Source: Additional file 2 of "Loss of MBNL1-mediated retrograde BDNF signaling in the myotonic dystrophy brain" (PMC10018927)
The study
The authors use cultured hippocampal neurons, a mouse model and human postmortem brain to ask how the cytoplasmic function of the RNA-binding protein MBNL1 relates to neuronal morphology, BDNF-TrkB signalling and the dynein light chain DYNLL2.

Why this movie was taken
It is part of the basic description of MBNL1 behaviour in living neurons. Rat embryonic hippocampal neurons were transfected at 4 days in vitro and imaged 1 day later by confocal microscopy at 37 °C. There is a single greyscale panel, labelled MBNL1-dEx5-mCherry: the signal is overexpressed mCherry-tagged MBNL1ΔEx5, the cytoplasmic isoform. No knockdown is mentioned for this movie; the methods mention 30 min of BDNF before live recording, but whether that applies here is unclear. The printed clock runs from 00:00 to 24:50 (apparently min:s, about 5 s per distinct frame; the methods state 2.5 s for 20 min). Each image seems to be shown twice. No scale bar is visible. The paper's motility analysis used the primary axon, at least 80 µm from the soma.

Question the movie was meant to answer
Does MBNL1ΔEx5 change position within the neuron over time, and if so, where and in what manner?

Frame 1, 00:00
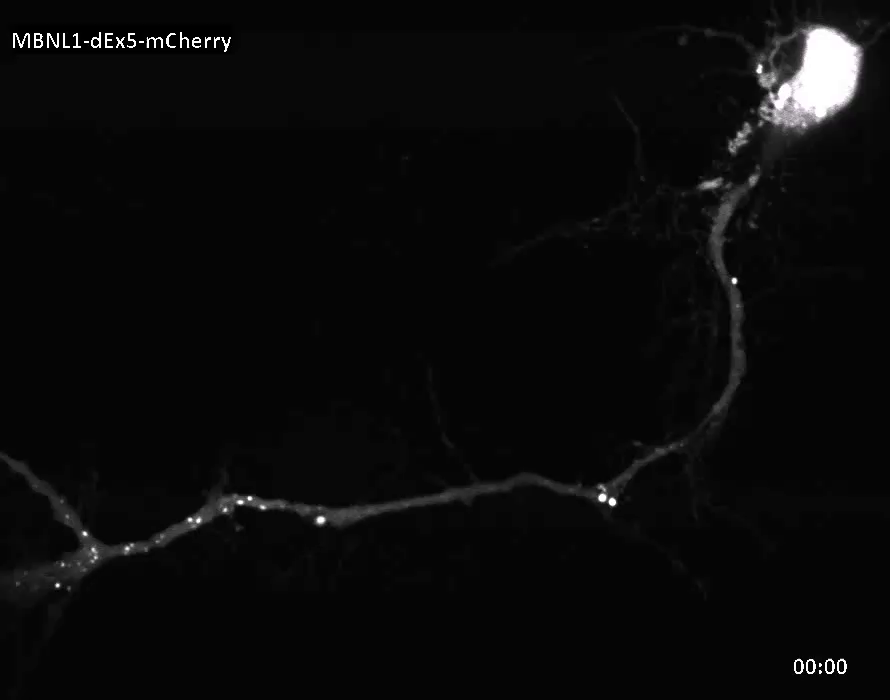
This young hippocampal neuron, five days in culture, is distributing an RNA-binding protein from its cell body into a long process, probably the primary axon, though no axon marker confirms that. MBNL1 binds RNA through zinc fingers; exon 5 promotes its nuclear retention, so the ΔEx5 isoform is largely cytoplasmic, where MBNL1 is known to influence mRNA localisation and stability. Neurons build such proteins mainly in the soma, and they reach distant neurites by diffusion or as granules carried along microtubules by kinesin (outward) and dynein (toward the soma). The movie asks whether MBNL1ΔEx5 uses such movement.

At the start, the protein exists in two pools. MBNL1ΔEx5-mCherry fills the shaft as an even, dim haze, consistent with soluble protein, and is also concentrated in compact puncta: one in the proximal shaft, a pair beside a side branch, another farther along, and many small ones around the distal branch point. The soma holds by far the most protein, but its saturated signal hides any nuclear exclusion. The puncta may be RNA granules; overexpression aggregates or lysosomes holding acid-resistant mCherry could look the same, as could the lumpy material beside the soma. One frame cannot show which puncta move.

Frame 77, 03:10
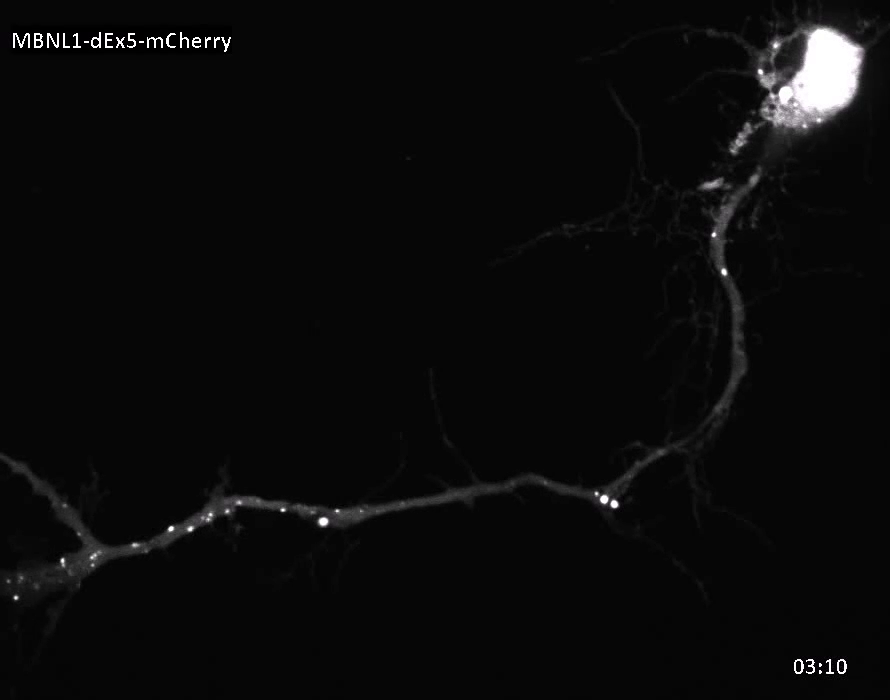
The neuron is moving part of its punctate MBNL1ΔEx5 pool along the process in both directions while holding the rest in place. The side-branch pair stays put for three minutes and the large punctum farther along only jitters, whereas smaller ones between the bend and the distal branch point regroup repeatedly. One just beyond that branch point shifts farther from the soma at around one minute, then nearly stops.

The proximal punctum holds still for about 75 seconds, edges somaward, runs outward by 02:45 and then reverses, so at 03:10 it lies only slightly nearer the soma than it began. Meanwhile a newcomer comes outward along the initial shaft and stops at 02:10, closer to the soma. Another small punctum reaches the side-branch pair from the soma side at 01:00; one leaves it distally from 01:25, perhaps the same granule, and arrives beside the large punctum by 03:05.

Such runs and pauses fit granules riding kinesin outward and dynein somaward, though no motor is visible; in mouse cortical neurons, isoforms lacking exon 5 form granules that move both ways at about 1 µm/s (PMC10256740). Lysosomes would move similarly. The stationary puncta may be anchored or aggregated, and the soluble haze persists.

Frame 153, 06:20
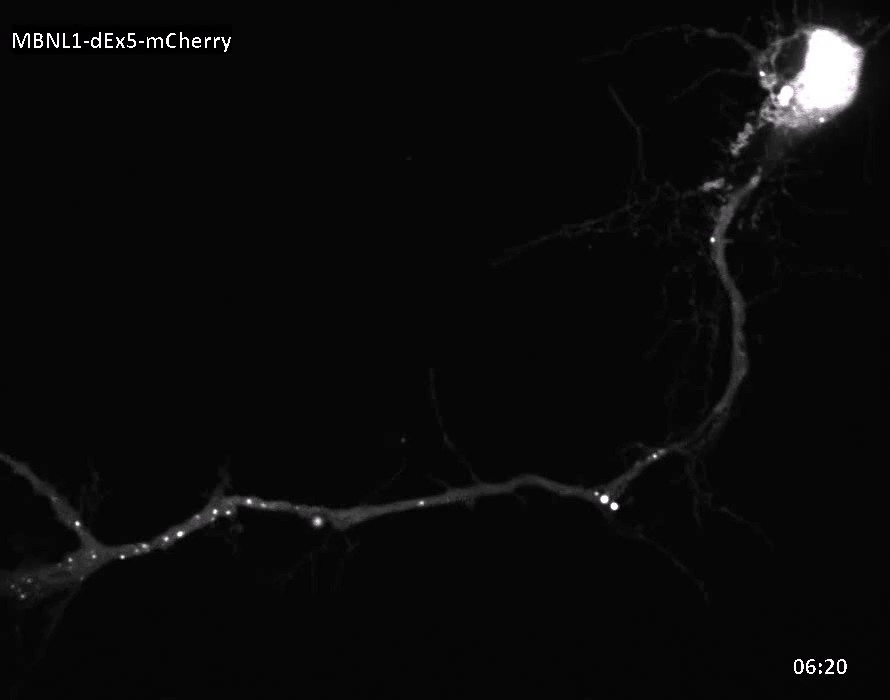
The neuron keeps moving small MBNL1ΔEx5 puncta both toward and away from the soma, with long pauses between runs. Just past the distal branch point, the punctum that had nearly stopped stays in place until about 04:15, shifts farther out by 04:45 and is then no longer seen, perhaps because it left the field. In the proximal shaft, the more distal of the two puncta runs somaward until it meets its stationary neighbour at about 03:30 and mingles with it until 04:05. One of the two then continues toward the soma in steps, fading at the start of the shaft around 05:50, while the other holds; which is which cannot be told after the meeting. This is net return, probably by dynein.

Small puncta also cross the middle of the process. One leaves the soma side of the large punctum at about 05:35, covers roughly half the way to the side branch by 06:10, then turns outward again by 06:20. Another comes outward and stops just before the side branch at 06:00. So fast runs go both ways and can reverse within seconds. A further punctum runs out of the shaft into the daughter branch between 04:20 and 04:45 and holds near its mouth, perhaps trapped where microtubule tracks diverge. The side-branch pair still does not move, consistent with anchoring or aggregation.

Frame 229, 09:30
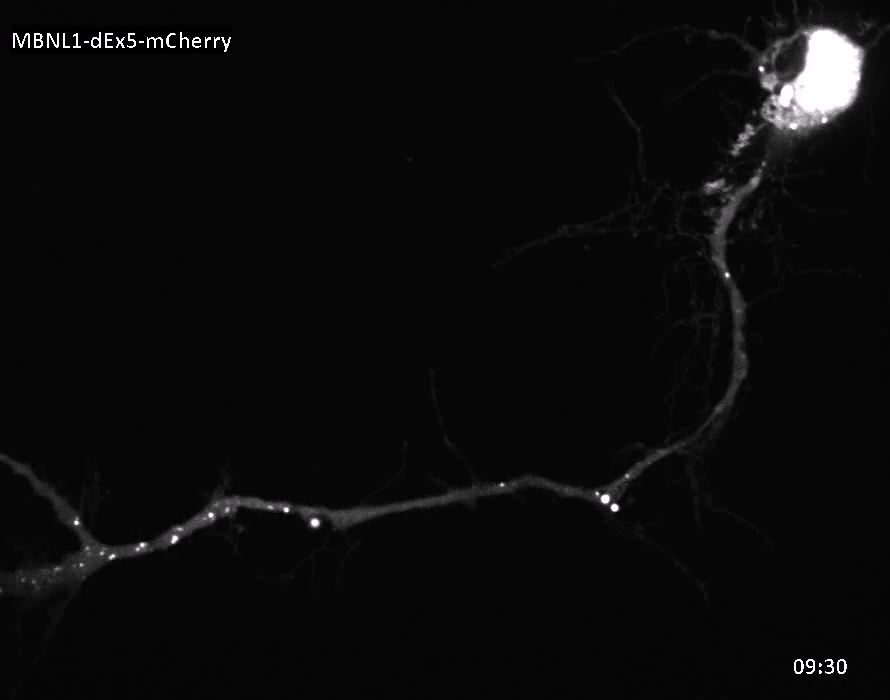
The neuron now carries MBNL1ΔEx5 puncta in opposite directions along the same shaft, at different paces. The proximal punctum holds still until about 07:30, steps away from the soma by 07:55, pauses with slight back-and-forth, then advances again by 09:20. A fainter one just before the side branch holds, then steps outward at about 07:55 and again near 09:25. Beyond that branch, the punctum that had turned outward at midway returns to the large punctum's soma side by 07:05. From about 08:20 one leaves there again and travels toward the soma, resting near 09:00 and still running at 09:30. Outward steps suggest kinesin and the somaward run dynein, with pauses probably reflecting tug-of-war or detachment; diffusion alone would rarely give such sustained shifts.

Near the soma, one punctum shifts toward the soma within the first part of the shaft between 08:15 and 08:30 and then fades, while a dimmer one creeps outward until about 09:00. A spot then brightens in the neck joining shaft and soma; whether it is the returning punctum is unclear. The soma's cytoplasm at its base looks finely vacuolated and has rearranged, perhaps from overexpression stress, so trafficking may not be fully normal. The side-branch pair and the punctum at the daughter-branch mouth remain fixed, strengthening the case for a separate anchored or aggregated pool.

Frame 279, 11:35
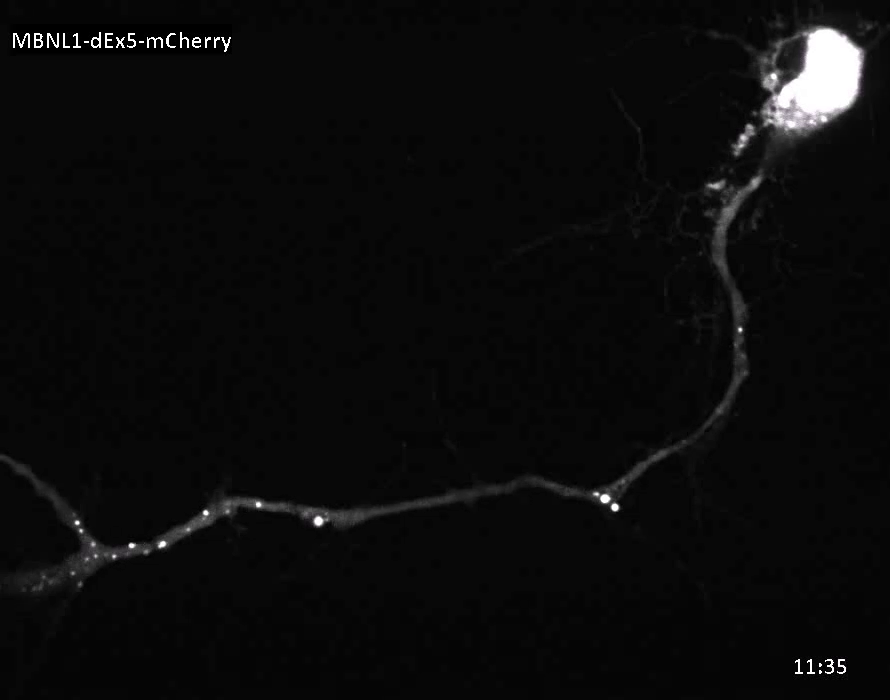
The neuron carries the proximal MBNL1ΔEx5 punctum on an outward, stop-and-go journey. It advances by 09:50, rests, advances again by 10:50, slips back somaward by 11:00 and then partly recovers. A net gain with a reversal fits a kinesin-driven granule opposed by dynein, though no motor is visible. The somaward punctum beyond the side branch stops just short of the pair at about 10:05 and shuttles there until it is lost after 11:15; whether it joins the pair is unclear. Another makes a quick excursion from the large punctum toward the soma at 09:50 and is back by 10:25.

Farther out, neighbouring puncta differ. One between the large punctum and the bend moves outward from 10:00, reaches the bend by about 11:00, then turns back by 11:35. A bright one midway from the bend to the distal branch point holds for over a minute, then shifts outward by 11:15, while one just beyond the bend barely moves. Neighbours behaving independently argues against bulk flow or drift. A second punctum intermittently appears beside the fixed one at the daughter-branch mouth, perhaps passing cargo.

The large punctum itself grows and brightens from about 10:40, as small puncta come and go beside it, so it may be capturing some of them, although a rise into focus is possible. In the soma, bright bodies and the finely vacuolated cytoplasm rearrange again, so stress remains possible.

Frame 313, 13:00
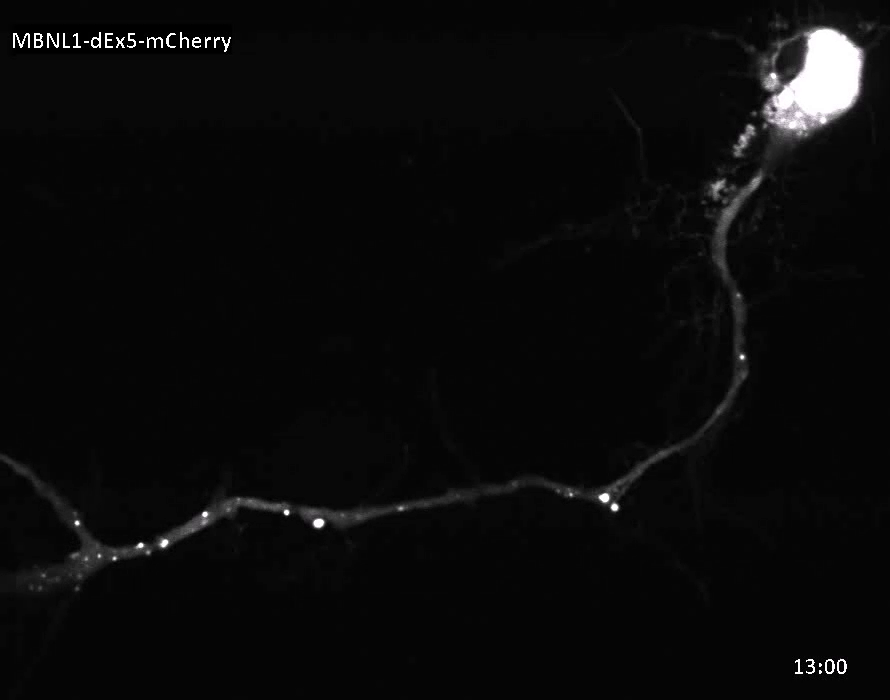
The neuron sends MBNL1ΔEx5 puncta both ways along the same stretch, with frequent reversals. Between the bend and the large punctum, a small one moves toward the soma by 12:05 and looks elongated by 12:20, perhaps two overlapping granules. From there one continues past the large punctum at about 12:30 and lies well on its soma side by 12:45, where it pauses, while another shifts outward toward the bend; by 13:00 a punctum is back near the 12:05 position, if it is the same one. Probably dynein and kinesin compete on these cargoes, and the large punctum does not block passage, even though it goes on enlarging. Near the distal branch point, a punctum shuttles beside a steady neighbour without clear net gain.

The proximal punctum gains more distance outward, mostly before 12:30, then rests. At the side branch, the small satellite cluster beside the fixed pair loosens at about 12:35, and small puncta lie just distal to the pair by 13:00, perhaps released from it.

Bright bodies and granular cytoplasm around the soma's dark oval space keep rearranging, so overexpression stress remains possible. The space itself keeps its shape; it could be a vacuole, a gap framed by a neurite, or the nucleus excluding this cytoplasmic isoform.

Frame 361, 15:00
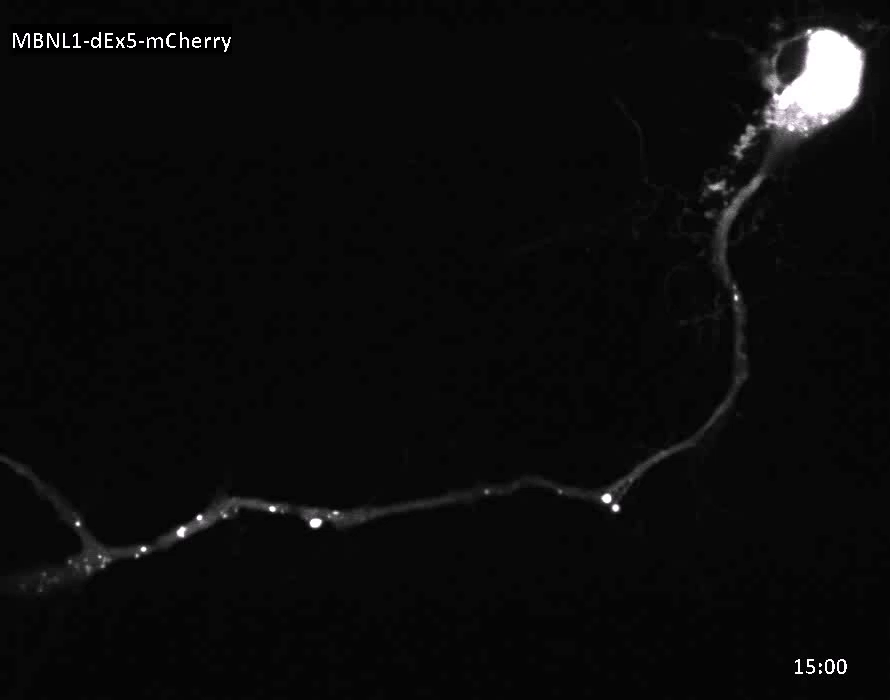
The neuron reverses its best-followed MBNL1ΔEx5 cargo. The proximal punctum, which had been gaining ground outward, creeps back toward the soma, slowly until about 14:05, then faster, with a rest from 14:35 until just before 15:00. If it is a single granule (a fainter one lies ahead of it, near its final position), it has lost much of its outward gain, so net delivery is uncertain. Dynein probably now dominates on it.

Neighbouring puncta switch independently. Before the distal branch point, a bright punctum that had held until 14:00 shifts somaward by 14:40, while the next one toward the soma stays put. One of the small puncta just distal to the side-branch pair runs outward at 13:15 and pauses until 13:45, while others shuttle on the soma side of the large punctum. The punctum just beyond the large one mostly holds until almost 15:00, then starts outward.

The large punctum, which had only jittered, slides somaward by about its own diameter between 13:40 and 14:00 and is back by 14:05, so it looks tethered rather than rigidly immobile. Its signal is now nearly twice that at the start, whereas the outer member of the side-branch pair has not gained, which fits capture of small puncta, though focus could contribute. The side-branch pair and the daughter-branch punctum still do not move. Bright bodies near the soma's dark space continue to rearrange.

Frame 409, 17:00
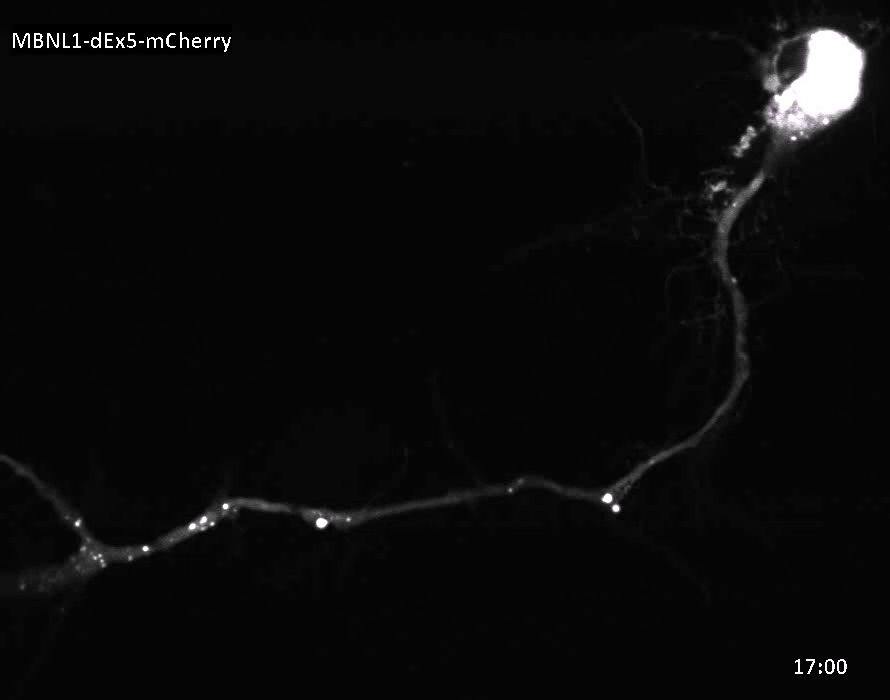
The neuron keeps reversing its MBNL1ΔEx5 cargo, and fast runs end in docking. The punctum that had begun stepping outward from the large one at 15:00 reaches the bend by 15:20 and then stays about there to 17:00, with small shifts. A brighter punctum farther out creeps somaward until it nearly meets a still neighbour, leaving a tight cluster. The bend may be a site where microtubule tracks end or cargo is captured, though that is a guess. Beyond the side branch, another small punctum runs outward by 15:40 and then sits motionless to 17:00, so runs also end in docking along plain shaft.

The proximal punctum continues toward the soma until 15:40, runs outward by 16:10, then pauses short of its 15:00 position, so switching yields little net delivery. On the soma side of the large punctum, a small one moves somaward until 15:40 and one returns by 16:20; two puncta came close together in between, so they may have exchanged identities.

A dim punctum shows in the initial shaft from about 15:30 and lies farther outward by 17:00, possibly newly exported, while a bright body appears at the soma edge. The large punctum shifts slightly somaward, while the side-branch pair remains fixed, again fitting looser tethering of the former.

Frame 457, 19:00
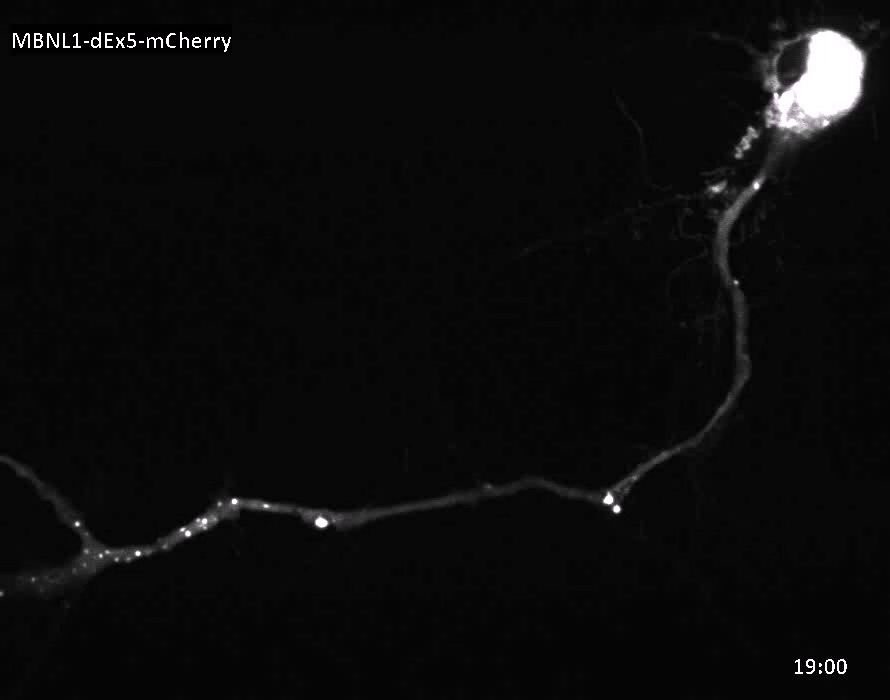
The neuron appears to load a fresh MBNL1ΔEx5 granule into its process, a plausible first step of supply to distal sites. A bright punctum sits at the soma edge until 18:05; by 18:20 it is gone and a similarly bright one occupies the start of the shaft, edging outward by 18:40 and then pausing. This fits kinesin-driven export, although the crossing itself is not seen. The dim punctum already in the initial shaft moves the other way, toward the soma, from about 17:35 and fades near the same place at 18:15, so the bright granule could instead include returning cargo, though it is much brighter than the dim one was.

Farther out, the tight cluster separates by 18:00 as one punctum moves away from the soma, then recovers slightly, so the earlier docking was reversible. The bend punctum edges to the soma side of the bend and dwells there. The punctum nearest the distal branch point creeps somaward, then reverses between 18:00 and 18:20.

By 19:00 a punctum lies between the bend and the large punctum, while the small one on the latter's soma side is no longer seen. It may have passed outward, or cargo may have left the bend. The punctum docked beyond the side branch leaves at about 17:15.

The older proximal punctum only jitters, and the daughter-branch punctum stays near the branch mouth.

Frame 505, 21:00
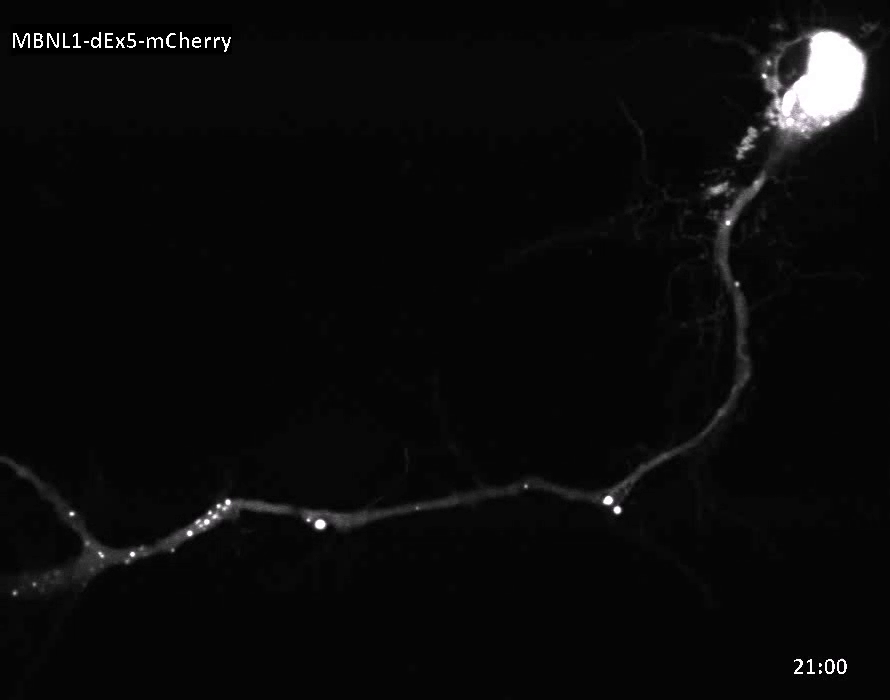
The neuron sends its newly loaded MBNL1ΔEx5 granule outward in one fast run. Starting just after 19:00, the punctum in the initial shaft covers roughly half the distance to the older proximal punctum in about 15 seconds, then jitters there until 20:35. It then darts farther out by 20:45 and slides back past its resting place by 21:00. A quick run ending in a dwell and a rebound fits kinesin-driven export opposed by dynein. The older punctum stays put.

Just beyond the side branch, a small punctum steps outward from about 19:45 to 20:25, then stops, possibly cargo leaving the fixed pair. Near the distal branch point, a faint one creeps somaward over about 90 seconds, probably dynein-driven, past steadier neighbours. The bend punctum shifts somaward at 19:40 and returns, and by 21:00 several puncta line up beyond the bend, so traffic still gathers there.

The daughter-branch punctum, which had held since 04:45, shifts slightly at about 19:10 and steps farther into its branch by 21:00, so it was paused or loosely tethered.

Bright puncta also appear around the soma's dark oval space.

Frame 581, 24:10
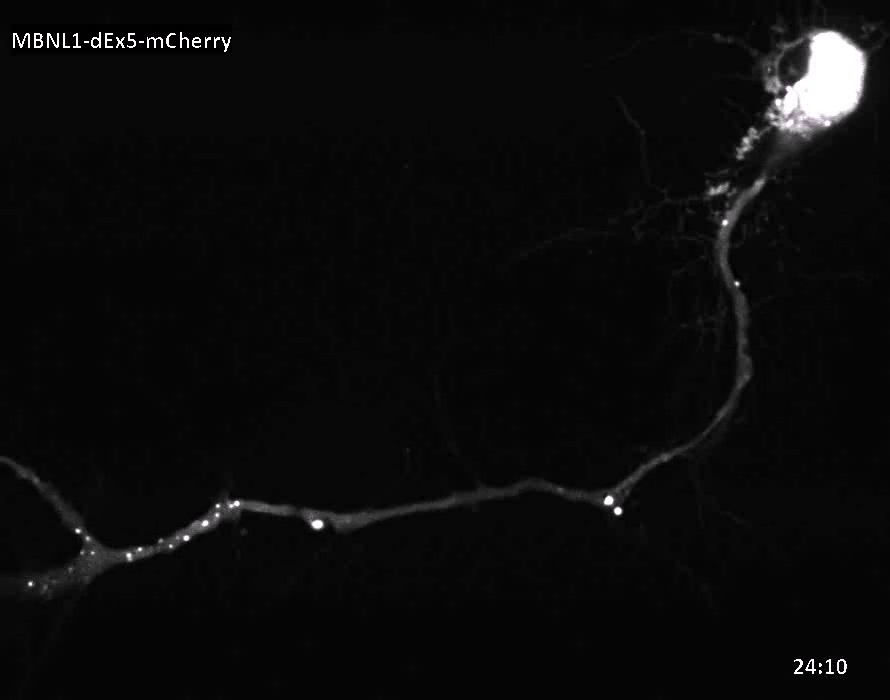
The neuron keeps many MBNL1ΔEx5 granules in motion, but much of the movement cancels out. The newly loaded granule slips toward the soma until about 21:55, runs back outward by 22:20, then eases back by 22:40 to roughly where it was at 21:00 and parks there, while the older proximal punctum beyond it stays put. The small punctum that had stopped beyond the side branch holds until about 23:40 and is then lost. The daughter-branch punctum holds its place until about 23:40, then returns to the branch mouth by 24:00, so its earlier step outward was also reversible. At the bend, a punctum moves somaward by 21:40 and is back by 22:35. A bright one near the distal branch point swings back and forth in the same way.

Such reversals fit granules whose kinesin and dynein engagement alternates, so patrolling or local retention is as plausible as one-way delivery. Granules of isoforms lacking exon 5 showed no preferred direction in mouse neurons either (PMC10256740), though lysosomes could behave similarly. Two puncta beside the soma's dark oval space disappear late as others appear closer in, perhaps the same ones. The side-branch pair remains fixed, supporting a separate anchored or aggregated pool.

